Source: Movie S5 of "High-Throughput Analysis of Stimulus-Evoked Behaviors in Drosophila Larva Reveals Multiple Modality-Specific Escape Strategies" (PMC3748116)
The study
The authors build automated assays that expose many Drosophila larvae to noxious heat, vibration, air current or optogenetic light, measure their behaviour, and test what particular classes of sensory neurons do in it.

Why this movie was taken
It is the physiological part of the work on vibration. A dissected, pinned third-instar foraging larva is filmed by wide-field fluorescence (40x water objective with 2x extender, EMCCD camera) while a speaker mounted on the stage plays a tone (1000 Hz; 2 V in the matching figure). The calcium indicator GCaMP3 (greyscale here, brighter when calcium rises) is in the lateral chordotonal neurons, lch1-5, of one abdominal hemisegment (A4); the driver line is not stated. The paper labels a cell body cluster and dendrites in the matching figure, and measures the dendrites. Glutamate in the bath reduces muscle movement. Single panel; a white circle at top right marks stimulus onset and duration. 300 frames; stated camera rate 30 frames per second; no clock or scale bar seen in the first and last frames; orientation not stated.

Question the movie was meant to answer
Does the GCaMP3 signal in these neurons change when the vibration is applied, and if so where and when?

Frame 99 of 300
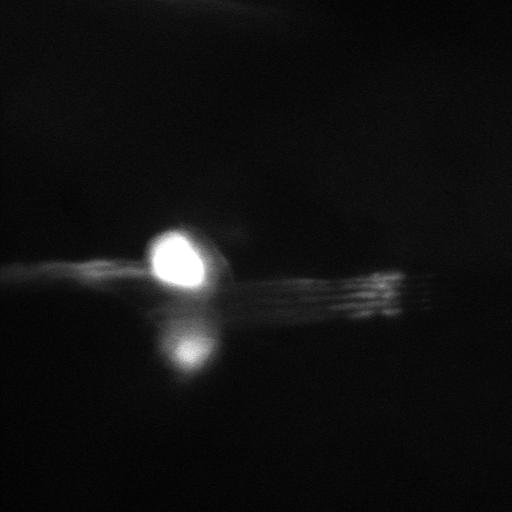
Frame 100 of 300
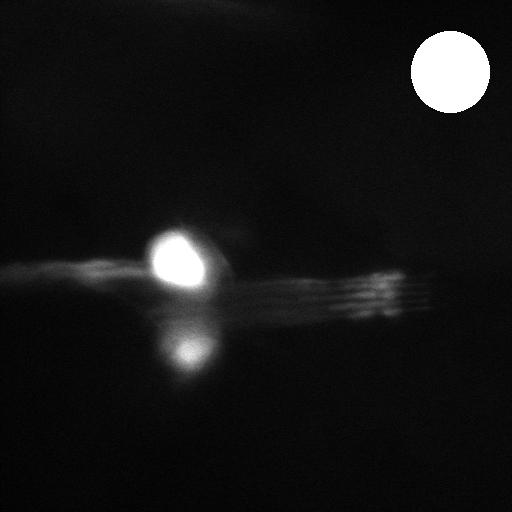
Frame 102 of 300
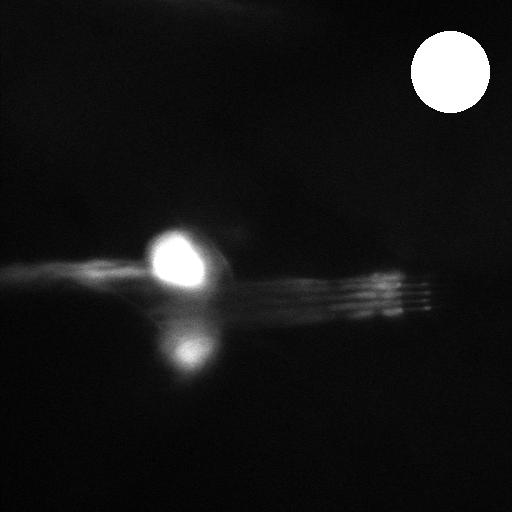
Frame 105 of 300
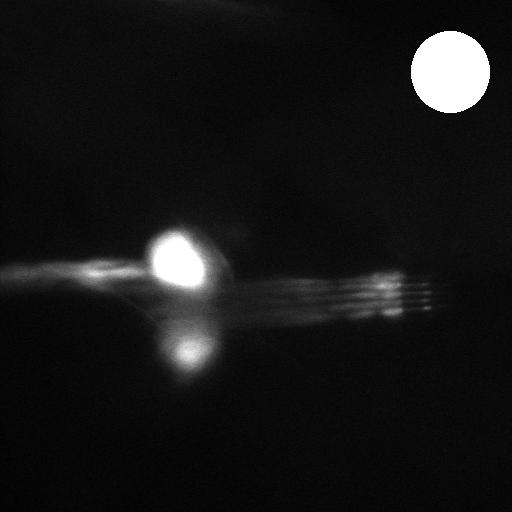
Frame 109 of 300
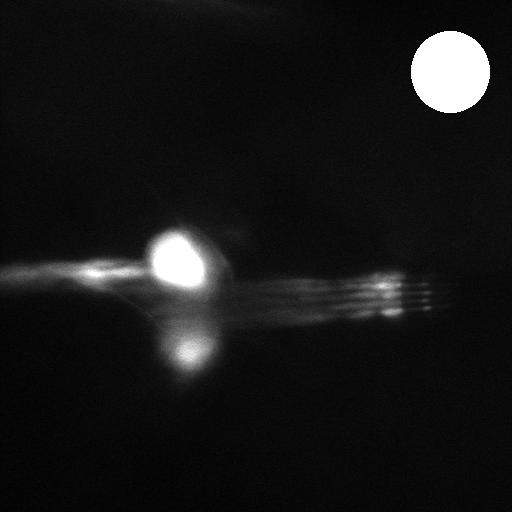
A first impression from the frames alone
Ciliary calcium starts at the proximal end and reaches the segments beyond the dots last. Seen: on the first frame with the marker, the threads between the band and the dots brighten by about half. The dots brighten strongly by frame 102, and the faint segments beyond them by about frame 105-106. The axon bundle has gained only about 3% when the proximal threads light up. Established: in chordotonal cilia, Nanchung and Inactive occupy the proximal zone and NompC the distal zone (PMC9349282). Inference: the first detectable calcium enters the proximal zone and spreads outward, even if transduction is initiated distally by NompC. Such a base-to-tip order inside a cilium in an intact organ is informative about which channel carries calcium. The distal part is very faint, so detection delay is a real alternative.

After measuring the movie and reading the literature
Vibration-evoked calcium starts in the inner sensory hair
In the one fly larva filmed, when its vibration-sensing neurons were shaken, calcium rose first along the inner part of the hair-like tip in all four responding cells, and about a tenth of a second later both at the far end of the hair and back inside the cell.

What the movie cannot tell comes first: which channel carries the calcium, because there is no mutant, no ciliary marker, no second larva and no faster recording.

A chordotonal neuron senses vibration with one cilium at the tip of its dendrite. Here the cilia are dim threads beyond the bright dendritic band; each has a dot, probably the ciliary dilation, and a fainter stretch beyond. The first reader claimed that calcium appears first in the threads, then in the dots, and last beyond them.

That order is real in all four responding cilia of this larva. In the first marked frame the threads reach 29% of plateau, 8-10 baseline standard deviations each, against 5% in the dots, 2% in the band and nothing distally. Half-rise comes at frame 100.4 in threads, 101.0 in dots, and 101.8 to 104.6 in successive distal segments.

Late detection of a faint signal fails as an explanation. The thread or dot waveform, shrunk to distal size with distal noise, reaches half-height by 100.6 or 101.4, against 103.2 observed; equally dim pixels beside the threads rise on time. Movement is too small and has the wrong profile.

Some measurements weaken the finer picture. With local background removed, the three distal segments are strictly ordered in only two of four cilia. Without plateau normalisation the thread still leads in all four, but leads the dot by less than a frame. One band and one dot were already above noise in the first frame.

The reader's wording also needs correcting. Calcium does not run simply base to tip. It is earliest mid-thread, and delay grows on both sides, into the dendrite as well as toward the tip, in four of four. A source in the proximal cilium with spread both ways is the simplest account. Diffusion from the dot fits the distal traces better than uniform lag or local entry, even with a separate rate for each segment, but the fit is imperfect and delayed local entry remains possible.

TRPV channels lie proximal to the dilation and NompC distal. Entry through TRPV is therefore a reasonable inference, not a result; NompC could still start the response electrically.

The paper plots whole-dendrite traces and stills, and the passages read do not discuss cilia. The nearest paper opened maps the two channel zones but not calcium in time. Zhang et al. 2013, the likeliest overlap, could not be read.

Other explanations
1. Detection delay, dimness or codec loss in the distal part: test run, rejected. 0.03.
2. Sensor saturation in the thread: cannot explain all, because absolute dF/F at frame 101 is 1.6 in thread and 0.2 distally; but unnormalised lags are shorter, especially thread to dot, so it may exaggerate the lag. 0.08 as the whole cause.
3. Direct but slow or weak calcium entry in the distal cilium (small NompC flux, buffering, cooperative GCaMP3 kinetics): fits worse even with three free rates (260 against 117), but only exponential entry from onset was tried; a delayed or mixed entry is not excluded. 0.2.
4. Uniform entry with geometry setting the speed (thin thread fast, wide dilation and dendrite slow): plausible for dot and band; poor for the distal segment, thin but slowest. 0.1.
5. Movement or refocus: 0.1 px or less in frame 100, wrong profile. 0.02.
6. Not exclusive of the best explanation: proximal calcium through voltage-gated channels or from stores rather than TRPV. Untestable here.

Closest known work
Nearest opened: PMC2882365 (passages): TRPV proximal and NompC distal to the dilation, with a sequential-role model, including a larval schematic. Same anatomy; it has no ciliary calcium timing in the passages read. Left as new: the time order of calcium within living larval cilia, proximal zone first, spreading both ways.
PMC10316460 (passages): larval lch5, channel positions; GCaMP7 tried, too fast to separate dendrite from axon. A different comparison.
PMC5895997 (passages) and PMC11728854 (passages): state the rival NompC and Nan/Iav models; no within-cilium calcium sequence seen.
PMC9349282 (passages): zones and protein transport. PMC5548486 (passages): lch5 dendrite and cilium, CIRL and cAMP. PMC11418168 (passages): lch5 spikes. PMC4582067 (passages): review.
Not opened: Zhang et al. 2013 (larval lch5; said in a check to use calcium imaging), the likeliest place for overlap; title search failed and guessed ids were not in the open collection.

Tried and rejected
Rejected: noise-matched delay, dim-pixel control, shift simulation, no-lag, uniform-lag, uniform and per-segment exponential influx. Not rejected: delayed or mixed local entry; geometry for dot and band. Saturation can change the lag but not make the order. Decay after the tone: distal 0.54 and band 0.64 against thread 0.37 at frames 160-170; agrees with a proximal origin but is confounded by bleaching and saturation, and the dot (0.37) does not lag the thread, so it is not used. Ten searches found no report of calcium order within a chordotonal cilium; the search covers titles and abstracts of open papers only.

